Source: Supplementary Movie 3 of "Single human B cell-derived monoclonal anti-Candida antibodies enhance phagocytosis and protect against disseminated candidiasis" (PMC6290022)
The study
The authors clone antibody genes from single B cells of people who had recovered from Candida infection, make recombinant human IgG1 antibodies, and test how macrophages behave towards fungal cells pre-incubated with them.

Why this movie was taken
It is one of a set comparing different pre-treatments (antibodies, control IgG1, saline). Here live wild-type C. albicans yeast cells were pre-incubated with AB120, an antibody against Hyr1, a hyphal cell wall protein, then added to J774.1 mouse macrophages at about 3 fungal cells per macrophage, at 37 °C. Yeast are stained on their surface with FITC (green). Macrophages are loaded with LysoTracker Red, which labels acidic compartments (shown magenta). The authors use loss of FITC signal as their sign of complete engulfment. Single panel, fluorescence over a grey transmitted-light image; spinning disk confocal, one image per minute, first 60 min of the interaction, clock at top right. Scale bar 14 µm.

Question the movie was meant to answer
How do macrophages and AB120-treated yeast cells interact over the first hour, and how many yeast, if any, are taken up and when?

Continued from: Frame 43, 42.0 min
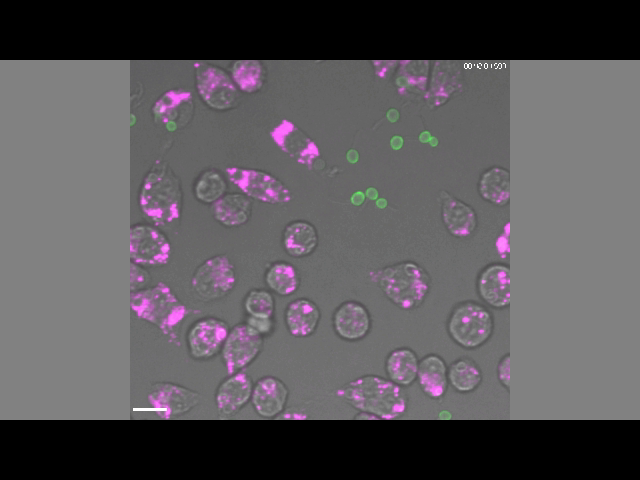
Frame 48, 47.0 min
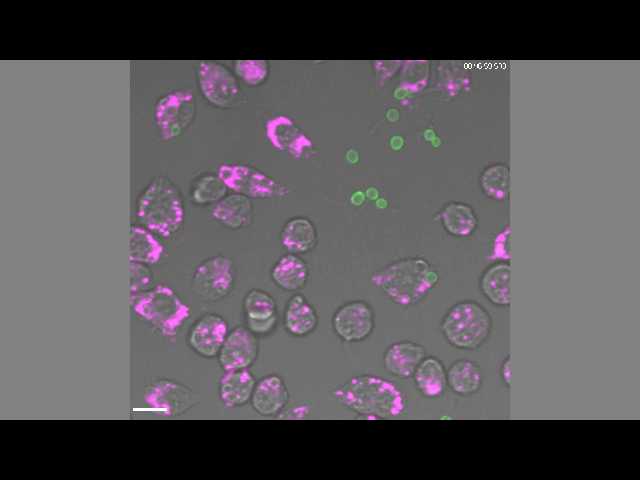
Enclosure now lags behind capture at several macrophages. The one right of centre gains another yeast by 43 min, yet its FITC persists through 47 min. The same cell shows about three unlabelled outlines by 46–47 min, matching the budding yeast and the two later captures, so particle load is one possible reason its cup is slow. The upper-left macrophage spreads over its still-labelled yeast, whose FITC has dimmed by 47 min.

At the upper right, the germinating yeast stays shared: its labelled mother cell rests against one macrophage while its germ tube spans to the neighbour. Being held at both ends may prevent either cell from closing on it. Another labelled yeast shows at the neighbour's edge only at 46 min.

The banded macrophage gradually gathers the body at its tip, with no protrusion by 47 min, making uptake likelier. LysoTracker now borders a small round space in the neighbouring spindle from 45 to 47 min, the lower-left and lower-right compartments persist, and LysoTracker still hugs the lower-edge oval's outline. Phagosome acidification therefore looks well supported, though uneven.

The main free group stays unreached and labelled, with lengthening germ tubes. A germinating yeast near the lower edge briefly loses FITC while outside, probably through focus.

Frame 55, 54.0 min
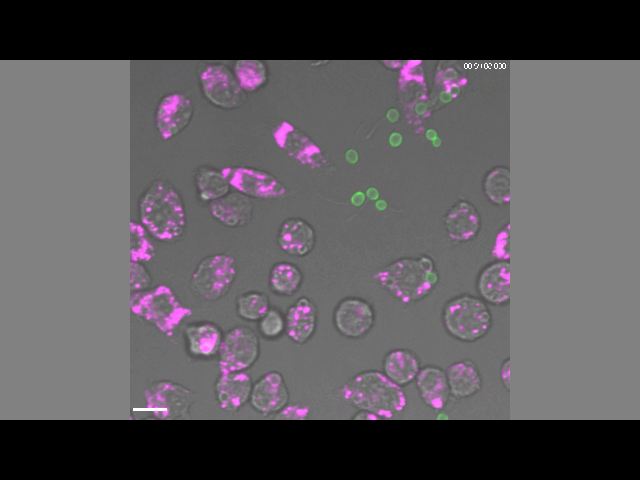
The upper-left macrophage slowly quenches its yeast. FITC on the fungus, already enclosed in the cell's outline, falls steadily from 48 min to about a tenth of a free yeast's signal by 54 min, while free yeast keep theirs. A gradual fade at a fixed site fits acidification of a phagosome better than a sudden closing cup. The macrophage right of centre still has not closed on its labelled yeast more than ten minutes after contact, and an unlabelled round body bulges beside it.

At the upper right, a macrophage pushes a LysoTracker-rich lobe toward the free group, carrying with it the shared germinating yeast, whose tube still spans to the neighbour. That neighbour held unlabelled round outlines at 50–53 min; at 54 min a labelled yeast appears in its lower end, either newly arrived or an ingested fungus regaining FITC.

The banded macrophage sends out a ruffle that nearly reaches a free yeast at 52–53 min, then withdraws it without a catch.

In the lower-left cluster, a LysoTracker compartment becomes larger and brighter as its cell shrinks and turns refractile, suggesting an acidified phagosome, perhaps with stress or partial detachment. The unreached yeast stay labelled, several with germ tubes of 10 µm or more.

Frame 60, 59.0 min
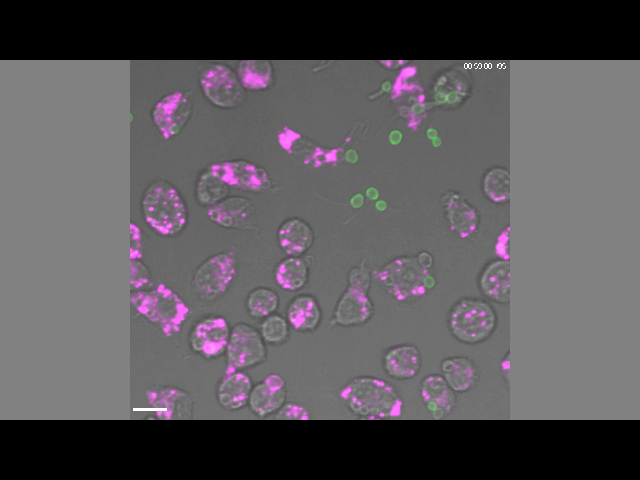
The upper-right macrophage holding the germ tube now loses its acidic compartments. Between 54 and 55 min its LysoTracker area falls by about three-quarters, and it is nearly gone by 56 min while the rest of the field keeps its label. In the same minute about four FITC-labelled fungal bodies show where unlabelled outlines lay, and the cell rounds, turns granular and shows fine filaments inside. Acid dims FITC, so its return together with LysoTracker loss fits collapse of lysosomal and phagosomal acidity, probably through membrane damage or early death. A shift in focus as the cell rounds could contribute. Elsewhere, hyphal growth ruptures phagosomes and neutralises them (PMC6134096).

Its neighbour goes on feeding: a germinating yeast dims as its lobe covers it and is probably engulfed by 58 min.

By contrast, the lower-edge macrophage's oval phagosome fills with LysoTracker between 55 and 59 min, having been bordered by it earlier. The banded macrophage reaches the free yeast with its ruffle by 56 min, and its acidic vesicles arrive by 58 min. The yeast barely moves, so the macrophage advances onto it. The lower-right macrophage draws over another labelled yeast.

Right of centre, the stalled cell keeps its labelled yeast at the edge, and the unlabelled body beside it now protrudes almost wholly. The central yeast trio, bearing germ tubes, stays uncaptured.

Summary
J774.1 macrophages find *C. albicans* by probing with processes, then reel the yeast in or advance onto them, and probably close actin-driven cups around them. Many contacts at 0–6 min were reversible, but uptake began early: one body was drawn into a lower-left macrophage at 1–5 min, and a process carried a mother-bud pair inside at 5–8 min. The mid-field macrophage took three yeast in turn, at 13–15, 16–19 and 23–25 min. Uptake was busiest from about 18 to 38 min, and the cell right of centre took yeast from opposite sides at 33–36 min. Closure often took two to three minutes, although the lower-edge oval needed about 14.

The fungi responded as well: fine filaments, probably germ tubes, were visible from about 15–19 min, reached about 5 µm by 22 min and exceeded 10 µm on some uncaptured yeast. After about 40 min captures became fewer and some enclosures stalled. LysoTracker filled several phagosomes, from about 28 min. At 54–56 min one macrophage lost its LysoTracker while ingested fungi regained FITC.

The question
Yes for uptake, not for its cause. Macrophages take up AB120-treated yeast throughout the hour. About a dozen uptakes are well supported because an unlabelled outline persists inside the cell, and perhaps 20 occurred in all. FITC-positive bodies rise from about 34 at 0 min to about 45 at 12–15 min as yeast enter the field or focal plane, fall to about 10–14 by 36–40 min, then level off. That is about three-quarters below the peak. In the single control movies the fall from peak is about half with control IgG1 and 40% with saline, while with AB119 and AB140 few labelled yeast remain. This suggests faster clearance than in the controls, but fields, magnification and yeast numbers differ, and nothing labels bound AB120, so it cannot show that the antibody caused uptake. FITC also flickers with focus and is dimmed by acid, so exact numbers are uncertain.

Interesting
A macrophage may be failing. The upper-right cell lost nearly all LysoTracker within two minutes as about four fungi regained FITC and the cell turned granular, with a germ tube spanning from it to its neighbour. Hyphal growth can rupture and neutralise phagosomes (PMC6134096), and pyroptosis is another possibility (PMC4072798). Confidence: high for the LysoTracker loss, moderate for loss of acidity, low for the cause. Test with a membrane-integrity dye, galectin-3 and a yeast-locked mutant.

Phagosomes acidify unevenly. The lower-right yeast was covered by LysoTracker about three minutes after uptake and the lower-edge oval was only bordered for half an hour before filling, while other outlines in the lower-left macrophage stayed unlabelled. In J774.1 macrophages only about 6% of phagosomes with live *C. albicans* were LysoTracker-positive at 30 min (PMC4324242). Confidence: moderate. Test with pH-calibrated yeast, LAMP1 imaging and killed yeast.

Closure can stall. The macrophage right of centre held about three unlabelled outlines, then kept a labelled yeast at its edge from 43 to 59 min; another yeast was gripped by two macrophages. Particle load or germ tubes could limit it; hyphae slow engulfment markedly beyond 20 µm (PMC3305454). Confidence: moderate for the stall, low for the cause. Test with membrane and actin reporters and an outside-only stain.

Free yeast stop moving as they germinate. Their typical step falls from about 2–4 µm a minute in the first ten minutes to about 0.3 µm from 24 min, so macrophages must advance rather than reel. Confidence: high for the immobility, low for adhesion over settling. Test with gentle flow, adhesin mutants and non-adhesive glass.

